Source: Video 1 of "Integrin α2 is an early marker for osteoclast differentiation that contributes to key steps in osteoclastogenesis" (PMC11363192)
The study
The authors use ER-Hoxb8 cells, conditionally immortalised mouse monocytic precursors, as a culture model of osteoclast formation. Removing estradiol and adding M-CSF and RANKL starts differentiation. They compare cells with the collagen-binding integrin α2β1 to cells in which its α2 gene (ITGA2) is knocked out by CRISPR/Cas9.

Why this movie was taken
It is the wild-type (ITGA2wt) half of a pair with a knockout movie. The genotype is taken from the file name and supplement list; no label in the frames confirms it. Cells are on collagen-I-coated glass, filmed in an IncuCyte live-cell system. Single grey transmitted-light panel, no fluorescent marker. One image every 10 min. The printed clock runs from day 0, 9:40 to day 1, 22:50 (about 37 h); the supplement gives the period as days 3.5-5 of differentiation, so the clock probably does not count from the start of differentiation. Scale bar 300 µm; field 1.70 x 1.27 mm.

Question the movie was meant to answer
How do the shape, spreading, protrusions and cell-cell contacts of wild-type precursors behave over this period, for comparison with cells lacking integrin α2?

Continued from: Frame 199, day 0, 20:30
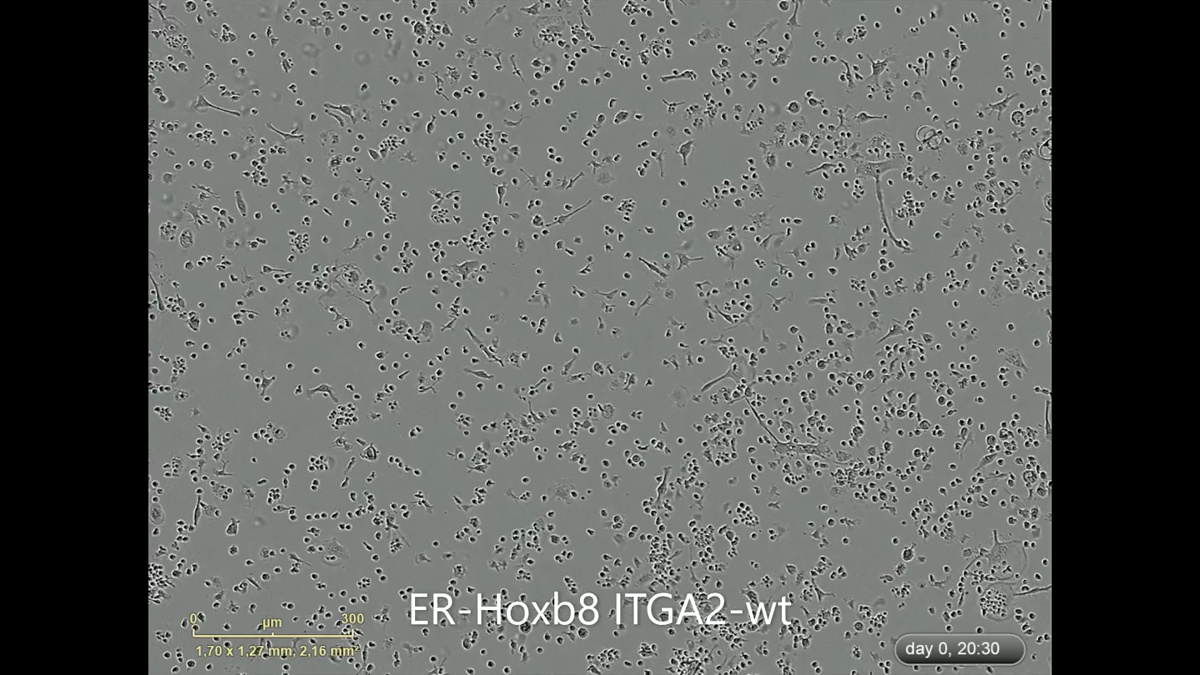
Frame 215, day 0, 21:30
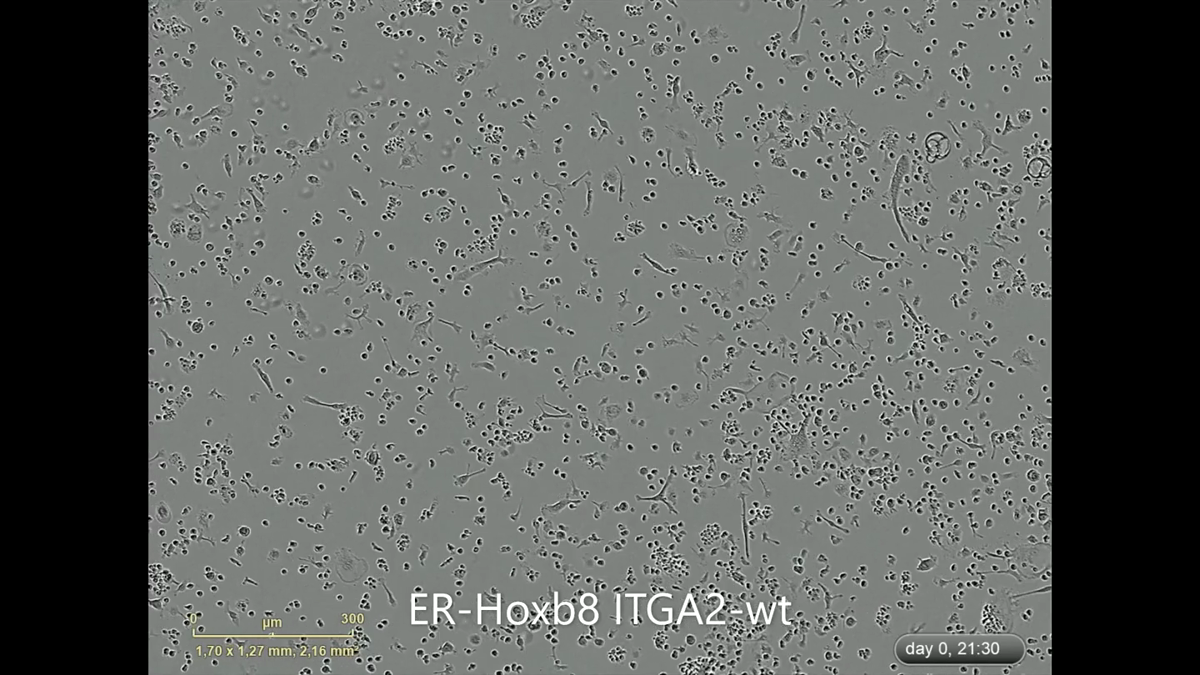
The polarised cell has stopped advancing and pulled itself in from both ends. Its sheet, about 120 µm long at 20:30, shortens first, by roughly a third at 20:50. The rear process then shortens from about 110 µm to a short piece of about 50 µm by 21:30, leaving a broad, spiky body among compact cells. Actomyosin contraction after loss of front adhesion would fit. A second cell, already spread beside the process's rear end, rounds and re-spreads its lamella there, reaching the largest extent at 21:30. The process seems to run up to its edge, but two bodies remain distinct, so this is contact without evidence of fusion.

The fan-shaped cell folds its lamella into a thick crescent with a convex flank while the tail holds, implying side-directed protrusion against a firm rear grip.

The lobed cell above it keeps crisp, partitioned rings and briefly shows a thin spread rim around 20:50-21:10, so nothing here indicates death. The packed bodies near the lower right stay as a clump while the flat sheet retreats from them, which supports their being overlying cells rather than nuclei.

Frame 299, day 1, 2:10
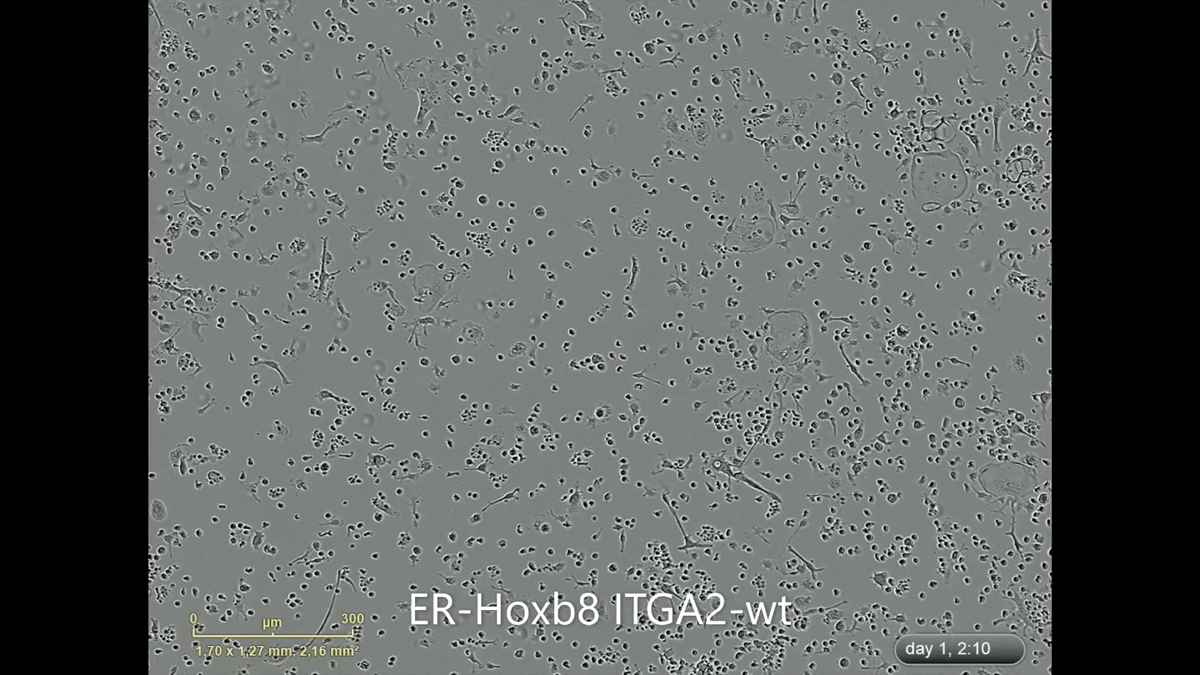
More precursors now hold broad, thin, smooth-edged lamellae, with several about 100 µm across by 2:10, so strong spreading is becoming more common while most cells stay compact. This suits osteoclast maturation, but neither podosomes nor nuclei can be resolved.

The second cell and the spiky one separate their bodies but keep a thin strand between them. It is plain at 22:00-22:30 and still there after the rounded lamella has advanced upward by roughly 90 µm from 23:00, reaching nearly 200 µm long by 1:20. This could be a retraction tail held by rear adhesions or a bridge between cells. The spiky cell re-extends several arms, then favours one stout arm by about 1:00, so its contraction was reversible; bright, vacuole-like bodies appear in it from about 0:00.

Near the right edge, another flat cell advances upward by about 100 µm after 23:40 while its tail end stays put. α2β1-collagen bonds could support such tails.

The fan-shaped cell pulls in by 22:00, becomes a ragged, several-armed cell, then re-spreads as a smooth round sheet at 1:00 and exceeds 100 µm by 2:10, with a small outlined oval at its edge. Retraction is therefore a phase it recovers from. The lobed cell above keeps its partitioned rings throughout.

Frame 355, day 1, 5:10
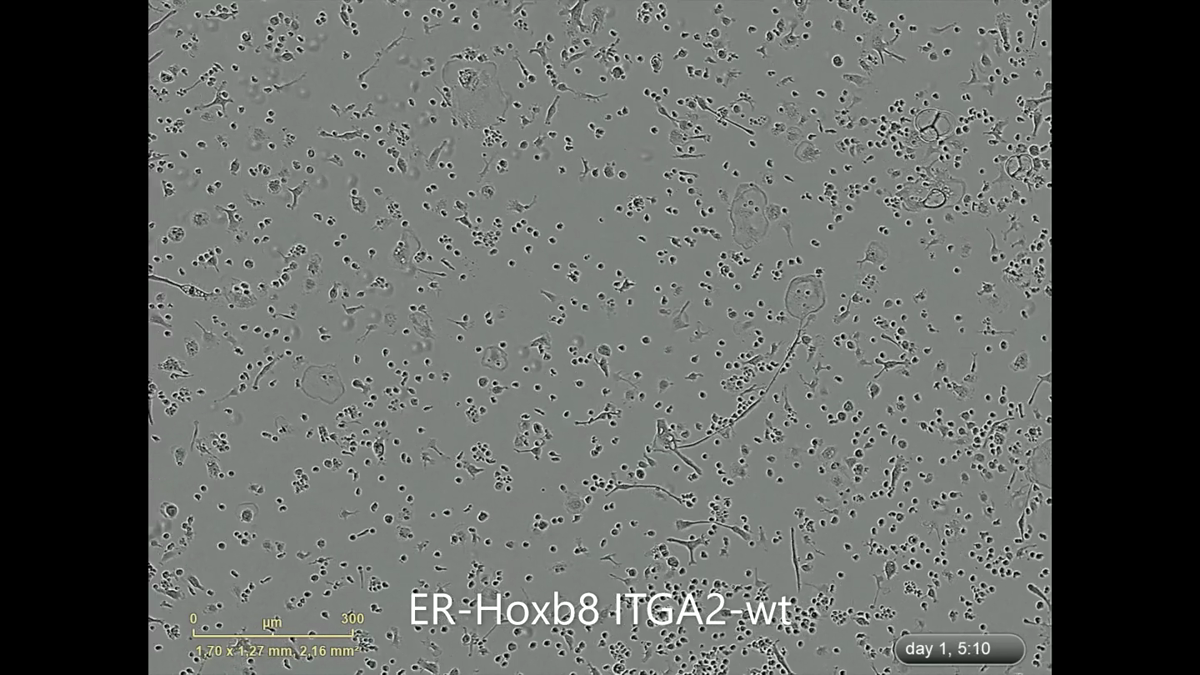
The advancing precursor and the spiky cell move farther apart without parting. The strand between them nearly doubles to about 350 µm and by 5:10 looks continuous with an arm of the spiky body. The lamella narrows around 3:10, re-spreads by 4:10 and ends some 80 µm farther up. The spiky cell loses its stout arm, travels about 110 µm sideways, roughly at right angles to the lamella's path, and grows another arm. Two actin-driven fronts probably stretch one link. It could be a retraction tail, a bridge between cells or a single two-ended cell. In other cultures, osteoclast precursors form long tunnelling nanotubes before they fuse (PMC8429379), but continuity of membrane or cytoplasm cannot be judged here and would not prove fusion. α2β1-collagen adhesions could help each end pull. Compact cells line the strand but stay distinct.

Broad spreading remains reversible. Near the upper right, the flat cell beside the ringed body turns from a smooth sheet over 100 µm across into a ragged, shallower one, while the outlined oval at its edge grows from about 35 by 15 to 45 by 35 µm, probably an enlarging vacuole. Elsewhere other broad, smooth-edged cells are spread, so the flat state persists in the population while individuals leave it.

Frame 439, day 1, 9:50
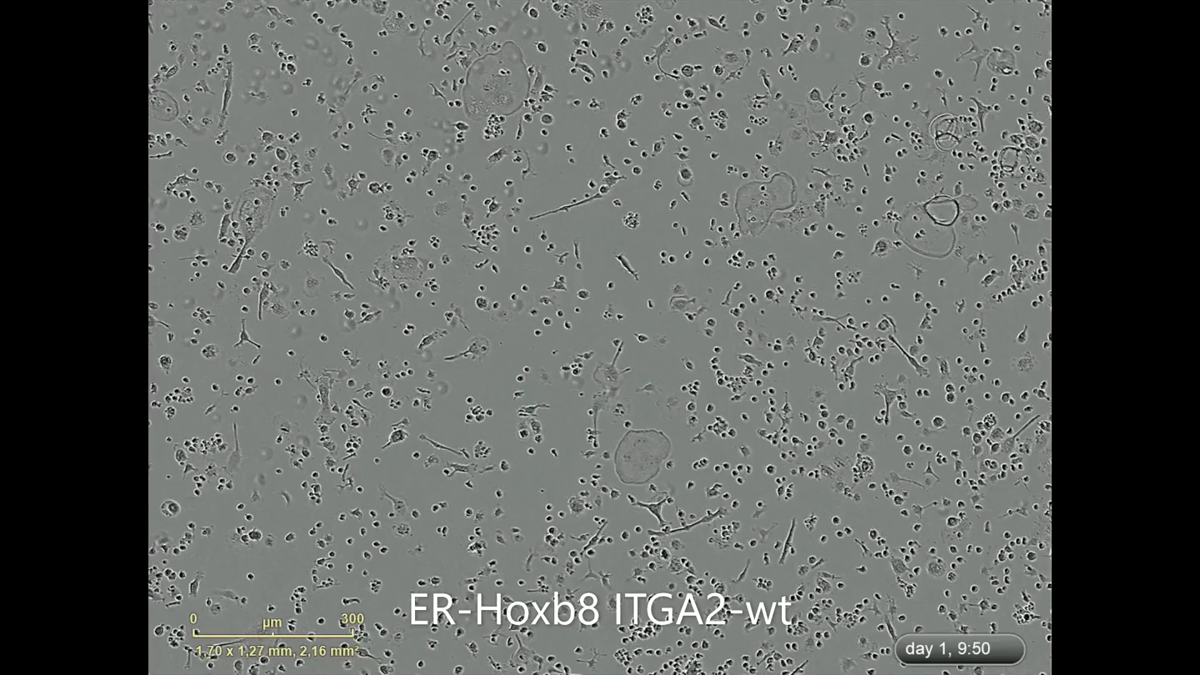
The stretched link finally breaks after about eight hours, and its two ends then behave independently, which favours two cells or a trailing tail over a single two-ended cell. The strand spans them at 5:50 but not at 6:10, though the upper lamella still trails a tail. At 6:40 that lamella is a crescent, and by 6:50 it has collapsed into a compact, ruffled body, probably through actomyosin contraction once adhesions gave way. The spiky cell has already begun to round out and flatten by 5:40, before the break, and becomes lobed at 7:00-7:30, then a smooth disc 100-120 µm across that stays nearly in place to 9:50. It switches from polarised pulling to even, all-round protrusion; α2β1 could supply grip. Its bright, vacuole-like bodies shrink and fade by about 8:50 as it flattens, so such bodies can be lost while a cell spreads.

The flat cell in the upper right regrows a sheet of roughly 120 µm around its oval, which meanwhile enlarges to about 65 by 50 µm, so this vacuole-like structure does not prevent spreading. A central flat cell turns ragged, then two-lobed, possibly one cell or two touching; fusion remains unproven.

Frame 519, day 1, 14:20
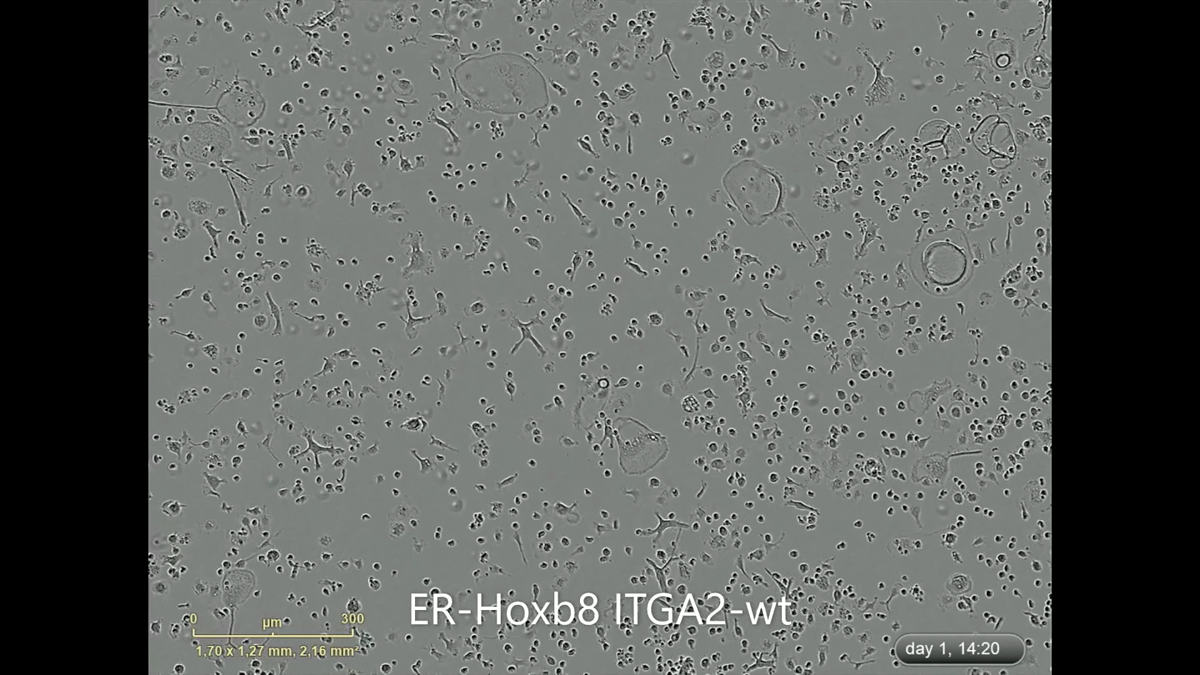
Large flat precursors now hold their spread state while their interiors change. In the upper right, the cell with the oval keeps advancing: its front moves down by about 75 µm, mostly before 12:30. The oval becomes a sharply bounded circle, is temporarily smaller near 11:50, then grows after 13:10 from roughly 60 to 85 µm and shifts from the sheet's edge to its centre, leaving a flat rim. A coalescing or swelling vacuole fits, perhaps from fluid uptake exceeding membrane recycling. Nearby, another ringed body, already divided by internal walls at 9:50, enlarges from about 60 to 100 µm and its compartments become unequal, as abutting vacuoles would if some swell or merge. Migration continuing around the vacuole argues against immediate death.

The two-lobed central cell loses its second lobe by 10:40 and re-forms a broad sheet by 12:50, favouring one cell reshaping. Its right edge then thickens, probably by ruffling or contraction. A thin strand reaches a small neighbour from 11:20, either a tail or contact.

The disc below centre stays put, narrows, then becomes fan-shaped. Near the top, another flat cell smooths and widens to about 170 µm, an osteoclast candidate, though fusion remains unresolved.

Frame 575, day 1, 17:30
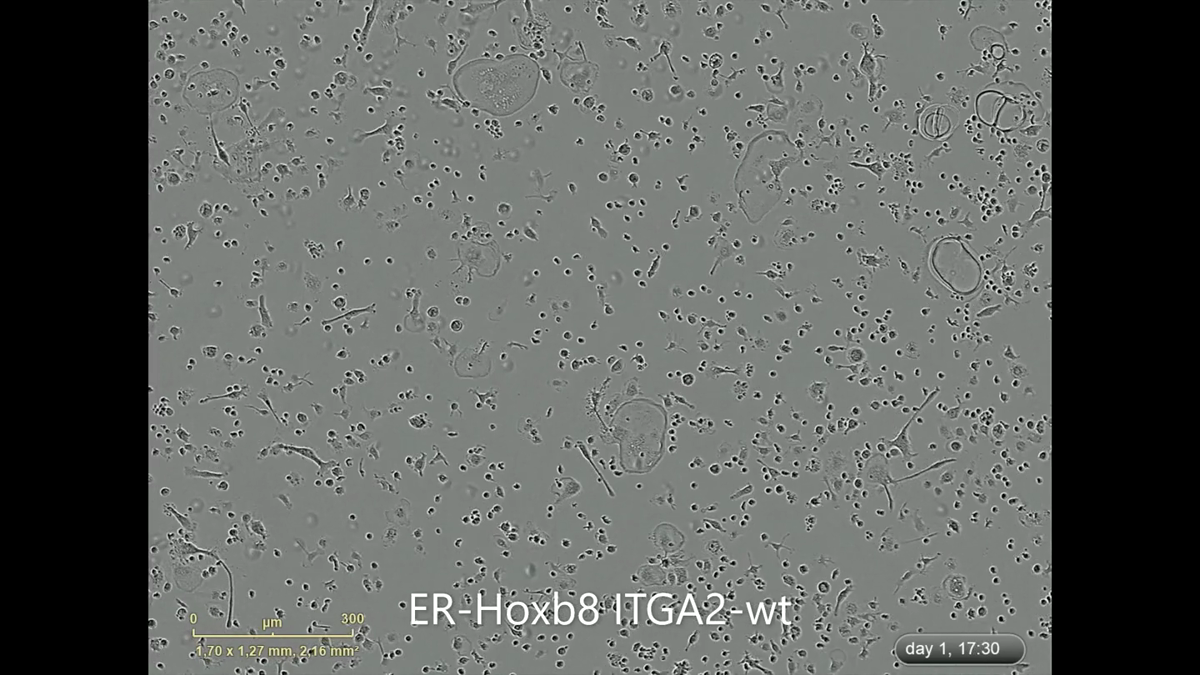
Several precursors now migrate by the same stretch-and-hold mode, and two of them converge. In the lower right, one cell's lamella advances left by about 80-100 µm until 16:20, while its rear tip shifts far less, so its tail lengthens. The cell above sends its front down by roughly 80-90 µm, its rear arm nearly fixed from 15:50. By 17:30 the upper cell has narrowed to an angular body lying close to the lower one, whose sheet has shrunk, tilted upward and left a second short tail. Contact-triggered contraction is possible, as is coincidence; fusion is not shown. α2β1-collagen bonds could help rear adhesions outlast front extension.

In the upper right, the large vacuole-like circle becomes kidney-shaped by 16:20 and two-lobed by 16:50, then one smooth oval by 17:30, with its surrounding rim much reduced since 15:00. Coalescing vacuoles or simple deformation would fit. The neighbouring partitioned body simplifies from several compartments to two halves sharing one wall by 16:20, which suggests that compartments have merged, and it spreads a thin rim of its own.

The large flat cell near the top stays spread as granules become conspicuous at its centre; they may be vesicles or nuclei, so multinucleation remains unresolved.

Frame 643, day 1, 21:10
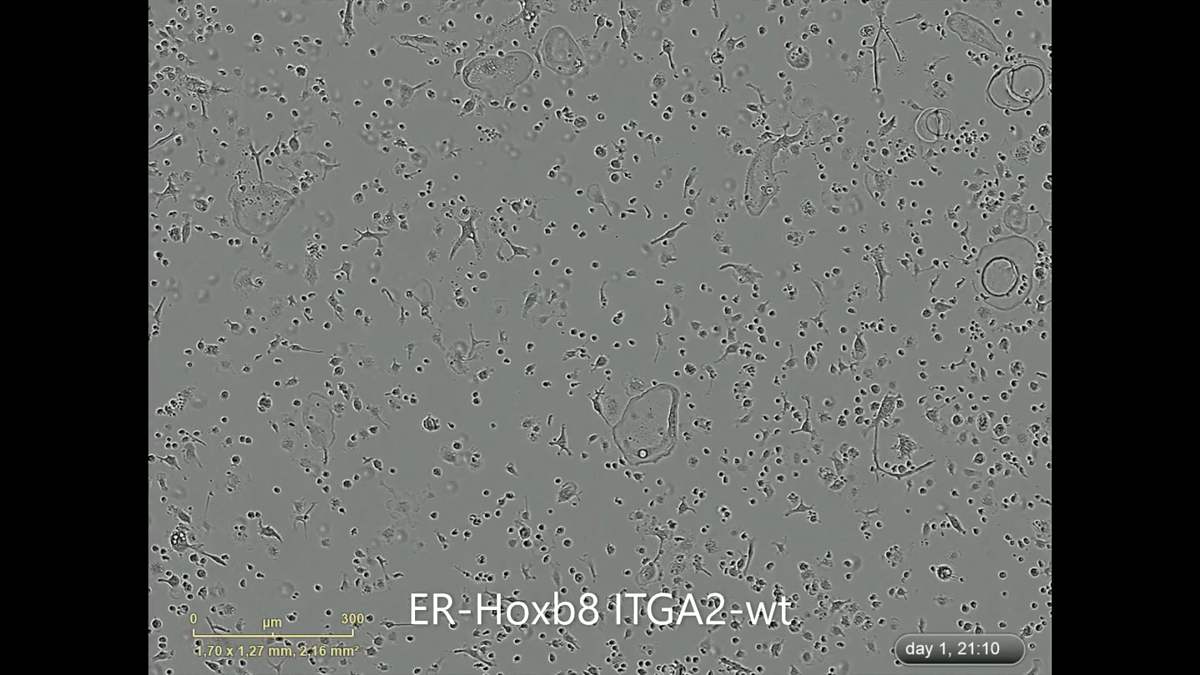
The two converging precursors touch and part without fusing. Around 17:50 the upper cell's tip lies against the lower cell's sheet; it then draws in its long arm by about 18:30 and stays nearby as a spiky body, spreading briefly into a round sheet at 19:40. The lower cell's body moves upward by roughly 120 µm while its rear tip shifts far less, so by 19:20 its straight tail has become an L. The bend then stays almost still, suggesting that an adhesion partway along the tail holds against the pull; α2β1 on collagen could supply it. Two bodies remain distinct at 21:10.

In the upper right, the vacuole-like oval rounds up and enlarges to about 105 µm at 20:00, folds inward from one side at 20:20-20:40, then gives way to a circle about 70 µm across within a re-spread sheet. Fluid loss or membrane remodelling would fit, and this reversal argues against progressive swelling toward death.

The former disc below centre spreads to about 165 µm by 18:20, then keeps its place while its right margin thickens, probably by ruffling or local contraction. Bright spots at its lower edge give way to one ringed body, perhaps a merged vacuole. A small branched neighbour keeps a thin process at its margin throughout, so some contacts last for hours without visible fusion.

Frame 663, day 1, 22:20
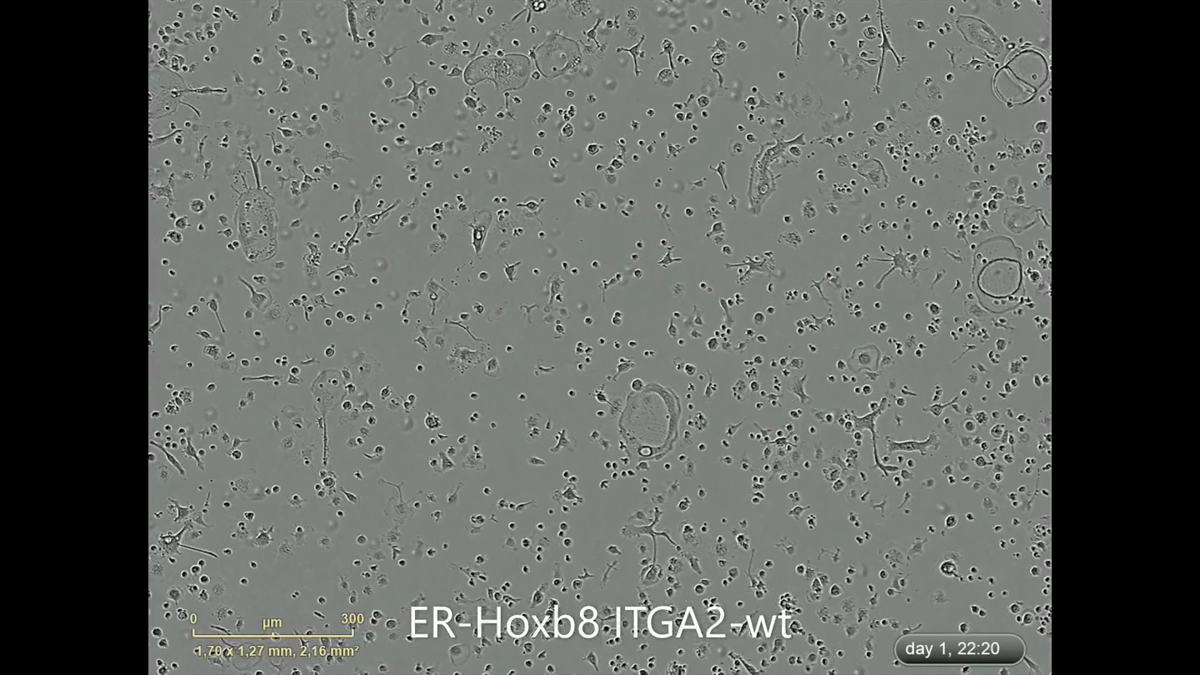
The L-shaped precursor's bent tail finally releases. Its rear foot, about 100 µm long at 21:10, is roughly halved by 21:30 and mostly drawn in by 22:00, so the far adhesion yielded after the body had moved on, probably under myosin tension. The adjacent spiky body re-extends into a separate spindle, so their contact has still not led to fusion. Left of centre, another cell extends its fan upward while its tail stays, stretching from about 135 to nearly 200 µm; α2β1 could supply that grip.

The vacuole-like structures behave differently from cell to cell. The right-edge circle enlarges again to about 80 µm, so its earlier shrinkage was a fluctuation. The smaller ringed body in the upper right, probably the one already lobed on day 0, is lost between 21:30 and 21:40, with a compact, dark body at its site. Having kept its compartments for more than a day, it ends within ten minutes; emptying with abrupt contraction, or death, could explain this.

The cell below centre becomes a smooth oval with a thick right ridge bordered by a thin rim, and its lower ringed body enlarges. Its small neighbour remains distinct, its process still at the oval's margin.

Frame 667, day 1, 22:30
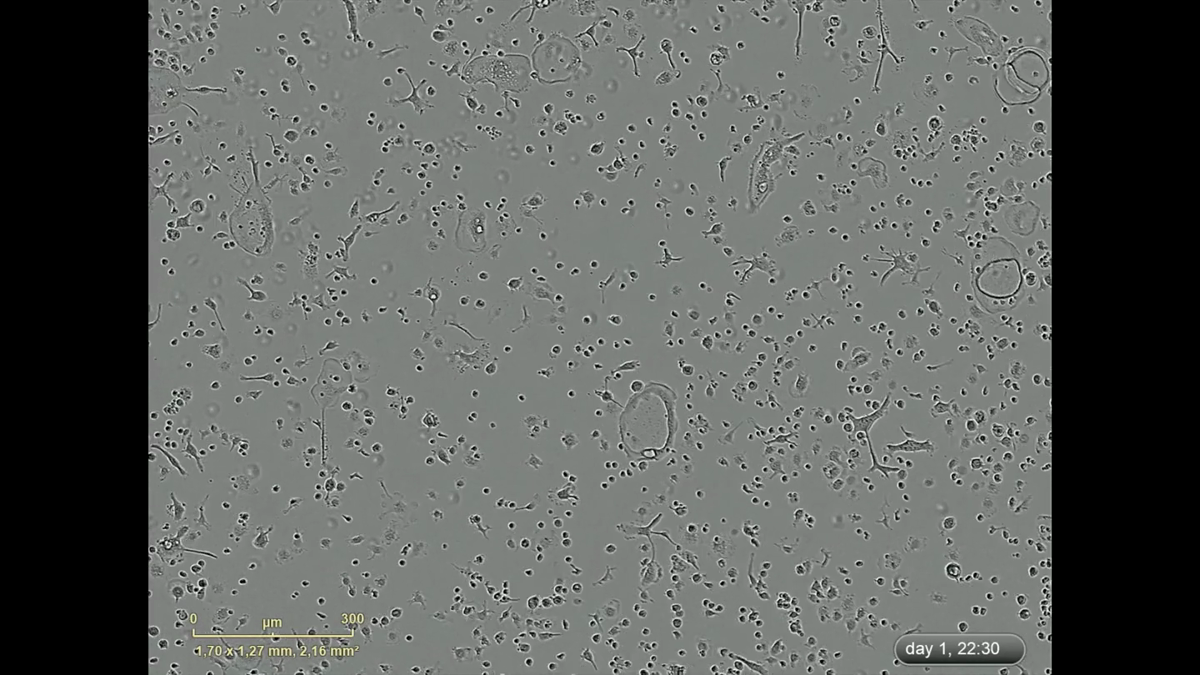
Spreading can switch on quickly in these precursors. Above and left of the large oval cell below centre, a narrow wedge-shaped cell with a bright inclusion puts out a thin sheet, broadening from roughly 30 to 60-75 µm within ten minutes. Actin-driven protrusion probably outran contraction, with α2β1 among the possible sources of grip. The inclusion persists, so it does not stop this spreading.

The oval cell keeps its form and right ridge, but its lower ringed body flattens from a circle into a wedge, so the enlargement noted at 22:20 did not simply continue. A deformable vacuole squeezed at the cell edge would fit, though a cell lying on top is possible. The small neighbour's thin process still reaches the oval cell's margin, as it has for hours; both outlines remain distinct, so this is lasting contact without fusion.

Left of centre, the fan-shaped cell broadens its front while its tail holds. The right-edge circle remains about the same size.

